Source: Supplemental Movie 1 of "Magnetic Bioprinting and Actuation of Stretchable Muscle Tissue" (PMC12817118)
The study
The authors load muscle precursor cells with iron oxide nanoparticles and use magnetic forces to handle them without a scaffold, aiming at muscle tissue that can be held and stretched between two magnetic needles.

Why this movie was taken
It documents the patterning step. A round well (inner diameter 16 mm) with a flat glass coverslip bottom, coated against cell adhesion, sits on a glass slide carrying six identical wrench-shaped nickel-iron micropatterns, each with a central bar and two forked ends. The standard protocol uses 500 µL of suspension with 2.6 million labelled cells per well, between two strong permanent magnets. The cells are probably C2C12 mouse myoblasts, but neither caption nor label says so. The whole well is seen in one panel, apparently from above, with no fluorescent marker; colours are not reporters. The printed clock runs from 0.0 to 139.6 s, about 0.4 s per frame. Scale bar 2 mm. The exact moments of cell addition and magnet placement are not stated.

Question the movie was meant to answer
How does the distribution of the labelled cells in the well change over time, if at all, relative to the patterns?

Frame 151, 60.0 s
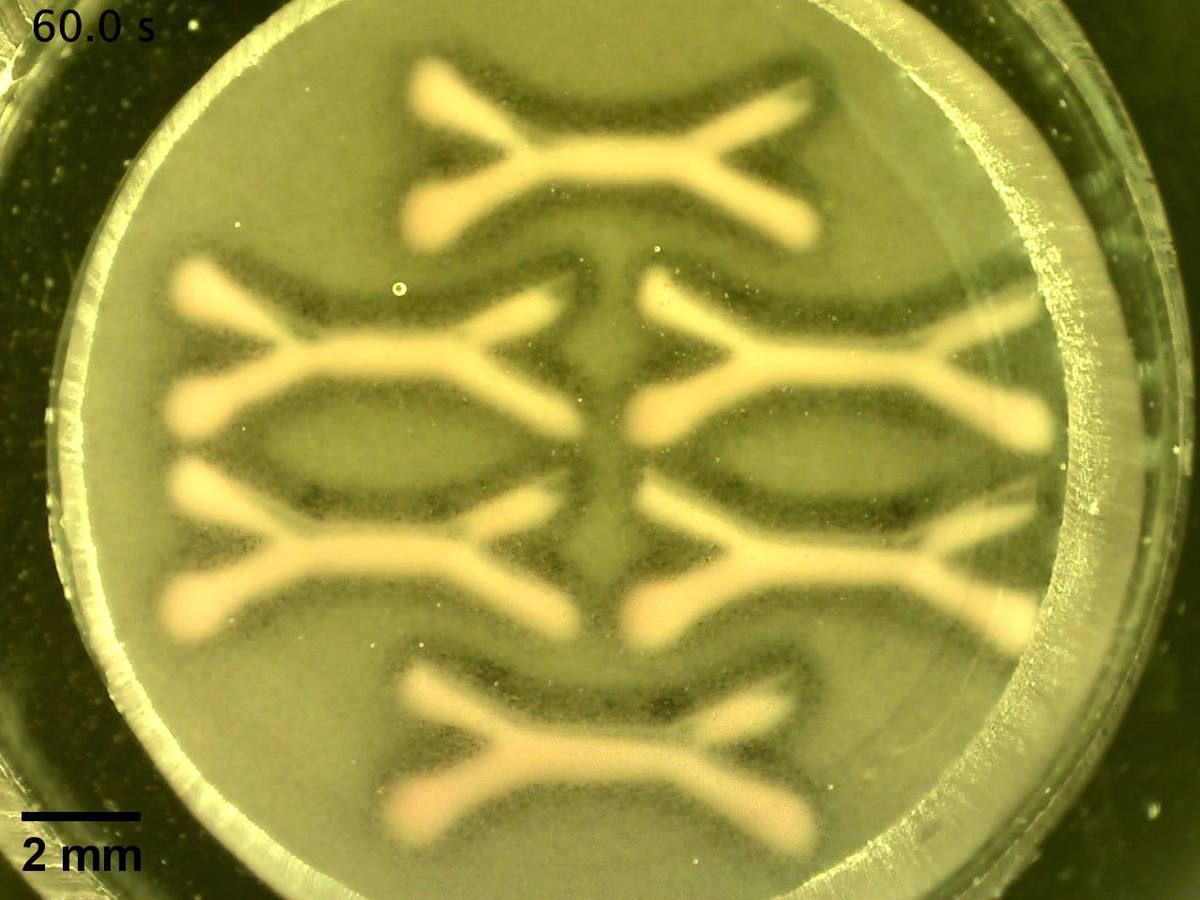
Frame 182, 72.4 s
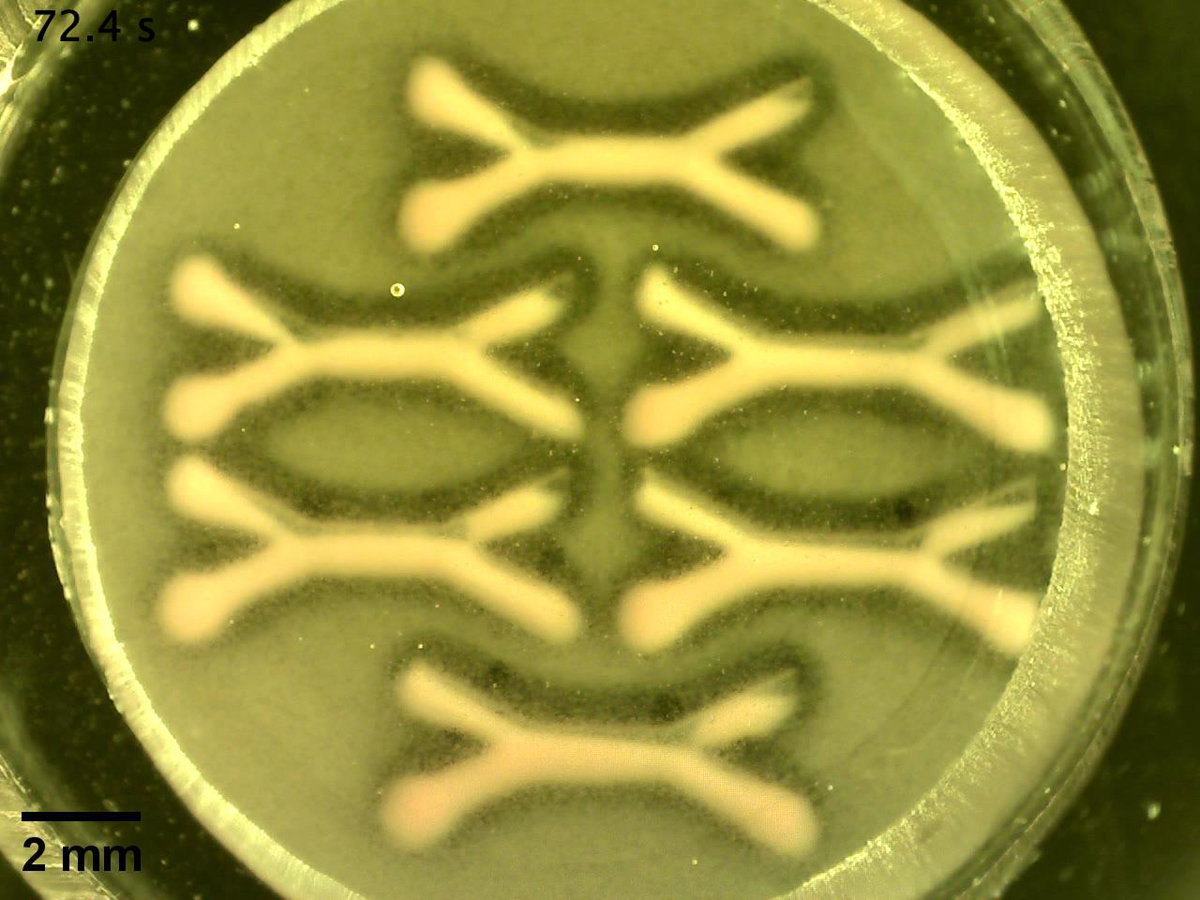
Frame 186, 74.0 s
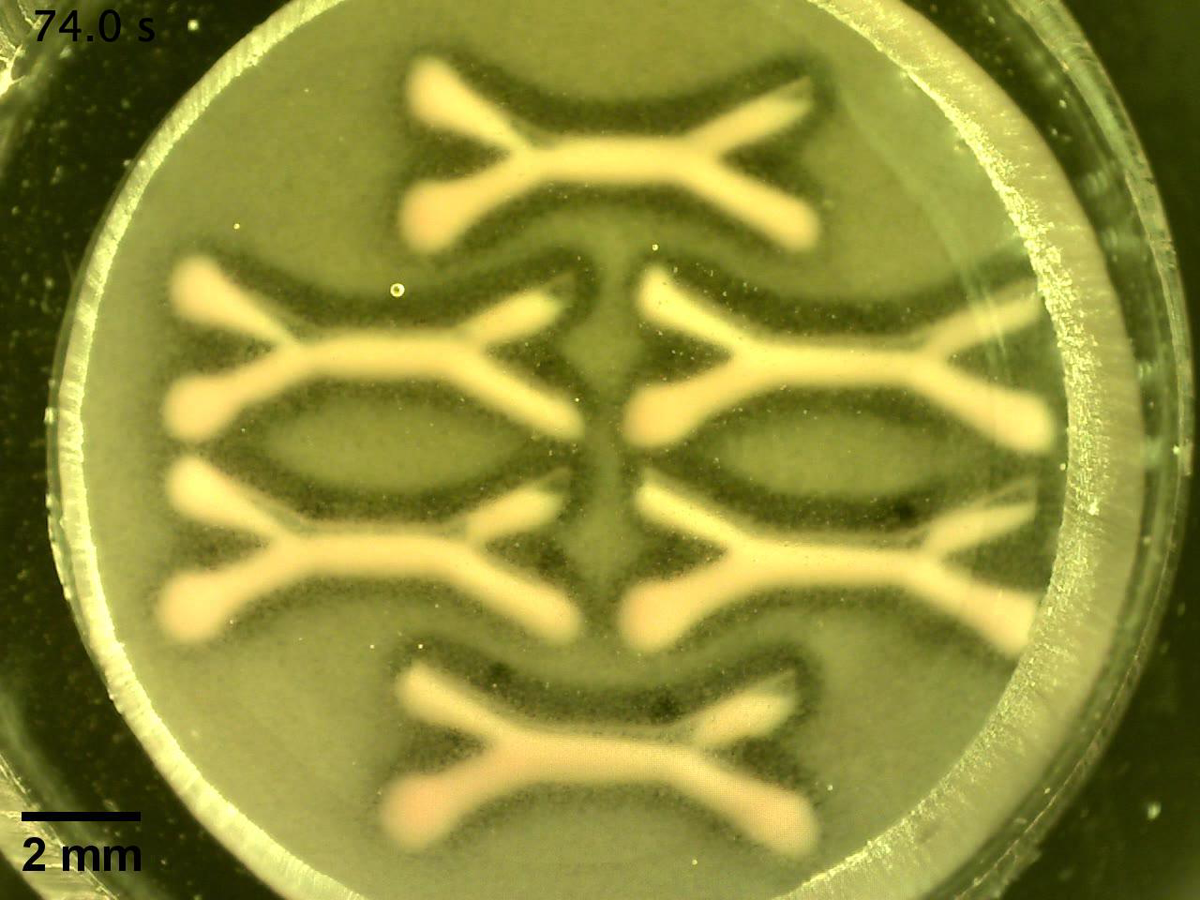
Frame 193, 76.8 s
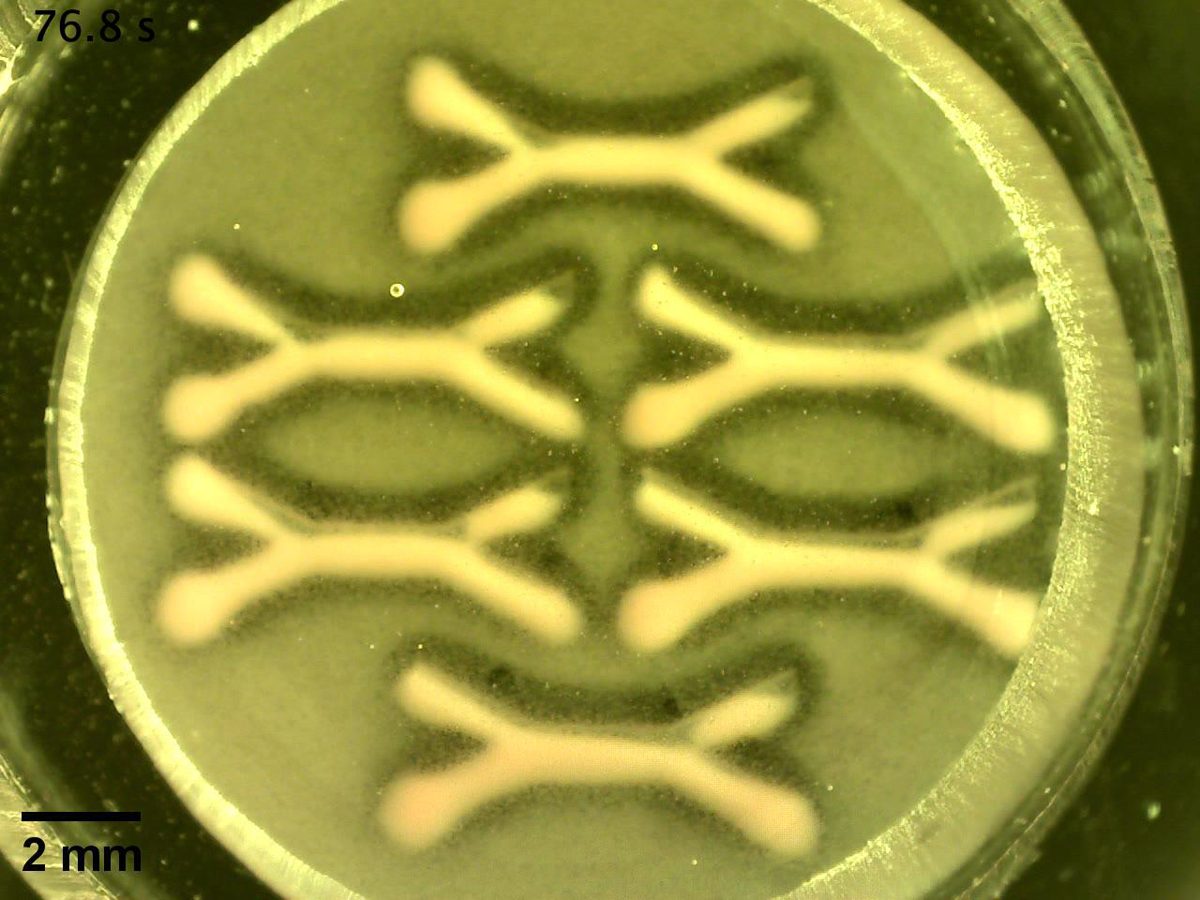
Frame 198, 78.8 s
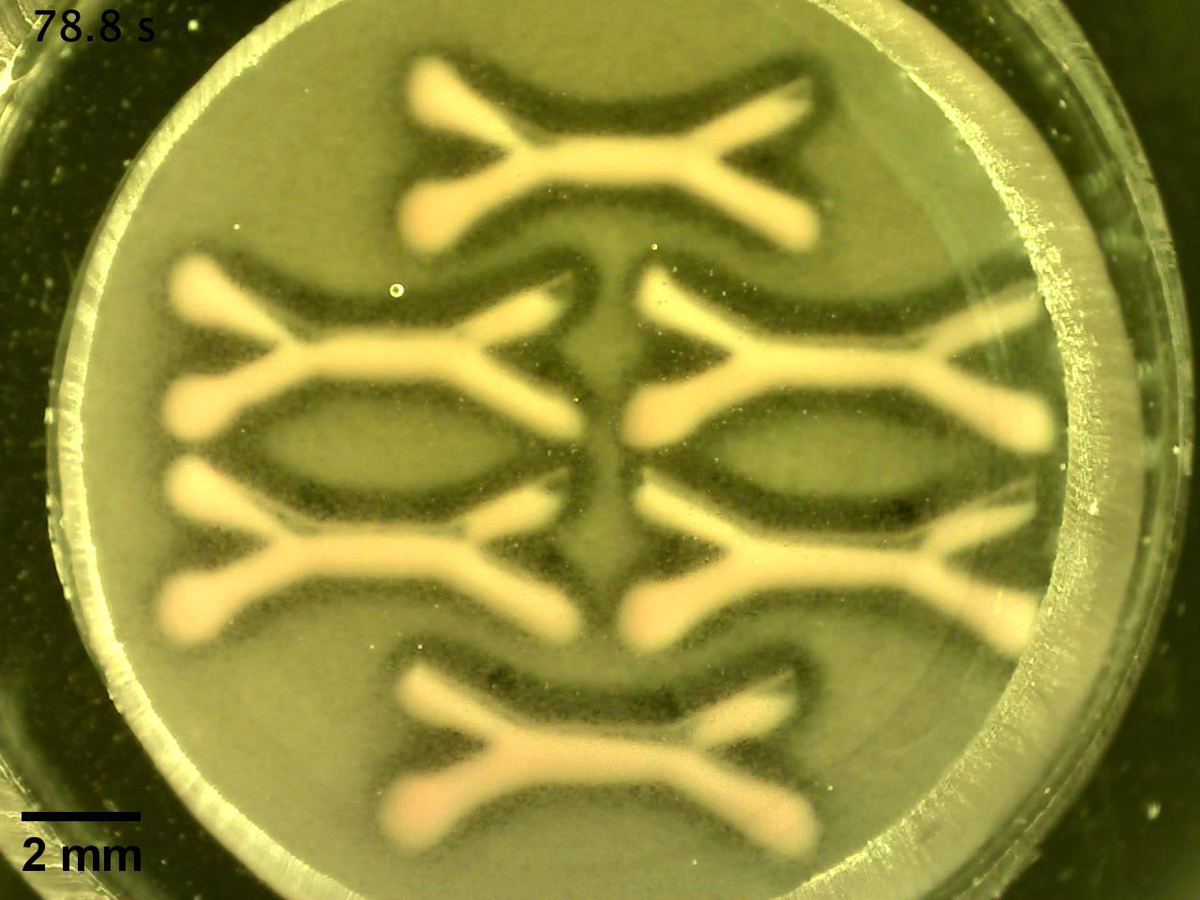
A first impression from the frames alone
The slimmest arm's cell pile is pinched at its root and nearly separates from the bar pile. Seen: the notes call one arm slim, but the late frames also show a notch at its junction with the bar. On the bottom wrench the arm's cells look like a near-isolated blob with a dark gap toward the bar. On the lower middle wrenches a narrow neck and a fine line cross the same place, while the top wrench's arm stays joined. The severity therefore seems to follow the same top-to-bottom order as the pile offset. Inference: bar and arm piles both sit off the metal in the same direction, which uncovers the inner corner where they meet. If the neck persists, cohesion between cells could form a tissue with three firm arms and one weak or detached one, so the eventual tissue might tear or hold unevenly between the needles. The movie does not show the later tissue.

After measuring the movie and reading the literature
One fork arm's cell pile is pinched
When iron-loaded muscle cells collect over six fork-ended metal patterns, the root of one fork arm is clearly thinned on two patterns and mildly on a third, but no arm comes apart; a slightly tilted magnetic field is the likeliest, untested, cause.

Three needed tests could not be run from the files: field tilt, pile thickness, and the later fate of these six piles. What follows is a shape measurement in one well and a guess at its cause.

Iron-loaded myoblasts settle onto six fork-ended metal patterns in about two minutes. The first reader saw the slimmest arm pinched at its root on every wrench and nearly separated. The pinch is clear at the upper-right root on 2 of 6 wrenches (saddle 0.74 bottom, 0.82 lower-left), mild on one (0.86), and not distinct on three (0.91-0.98); the other 18 arms lie at 0.92-1.00, with frame-to-frame SD of 0.01 or less. Blue keeps the bottom, lower-left and middle-left wrenches lowest. No arm loses its join up to 70% level and one of 24 does at 80%. The bottom neck is 21 px against 48 px for its arm. Depth does not grow after about 38 s; only width shrinks. The upper-right arm is the slimmest on just 3 of 6, and three upper-left roots are narrow too, though not dim. The fine line is bare metal rim.

The proposed cause, piles displaced off the metal, is partly right. Lower wrenches are worse within each of three columns, but the overall rank correlation is -0.6 with six points. About 11 of the bottom wrench's 26.5 px offset is refraction.

I favour a slightly tilted field, at about 60%. A thin soft film magnetises easily in its plane, and a toy model tilted toward lower left weakens the upper-right root, spares the lower-right and shifts the trap. But the direction was chosen to match, some directions fail, a larger demagnetising factor gives too small an effect, and the model predicts upper-left dips of 0.73-0.87 where I measure 0.92-1.00. A sideways magnet pull or uneven seeding is not excluded. A magnet was in place during pipetting; that it was a single one, unlike the protocol's opposed pair, is inferred.

Finished tissues in Figs 1G, 2A-B and 7A and in Movie 2 have joined, sometimes unequal arms. None is known to come from this well, so a weak arm in the final tissue is neither supported nor excluded.

The parts of the paper I could open do not mention the pinch; the supporting PDF was unavailable. One-sided capture set by the external magnet is known (PMC7010825). What is left is a small alignment warning.

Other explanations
Whole-magnet sideways pull (an off-centre magnet's own gradient): 12%; explains a common shift and fat lower-left ends, not separated from tilt by any test here.
Uneven seeding by the pipette, aimed toward lower left: 10%; may feed bulbs, but does not easily leave bare rims beside full piles.
Oblique view or refraction: 8% as main cause; it moves the bottom rim 11 px but does not dim one root.
Cells drawn from the root into bar and arm by a symmetric trap: 4%; the zero-tilt model gives a 6% dip equal on four arms.
Defective metal pattern: 3%; frame 1 outlines look intact at the roots.
Active contraction or cohesion: 1%; dip present within 40 s.
Other: 2%.

Fate claim (tissue with one weak arm): untested; no evidence for it, not excluded for these six piles.

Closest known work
Nearest opened: PMC7010825 (passages): labelled cells gather on one side of magnetised scaffold fibres as set by the external magnet's position, with attractive and repulsive regions. Same principle of one-sided capture; differs in 3D fibres, no branched pattern, no pinched junction. Left as new: only the root thinning on a branched planar pattern, 2-3 of 6 wrenches in one well.
PMC12817118 (source, opened): same patterns; symmetric simulation and joined tissues, no necking discussed.
PMC13202588 (same group's review, passages): shows wrench tissues; the cited 2026 Biofabrication paper on initial geometry was not found in PMC.
PMC10511261 (abstract only): review of magnetic manipulation.
No paper found on weak roots; open literature only.

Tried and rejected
Red-plus-green saddle replaced by green and blue because red saturates in about 6% of pixels. Strict severity-by-offset order: only partly holds. Thin line as a cell strand: it is the metal rim. Frame 1 metal as zero for offsets: liquid shifts the apparent rim. Middle-right UR as 'cut' at 80%: a scaling effect. Movie 2 kink as a repeat: it forms when two arms fold together on the needle. The claim that the model's double upper-root pinch matches the movie: withdrawn for brightness, kept only for widths on 3 wrenches.

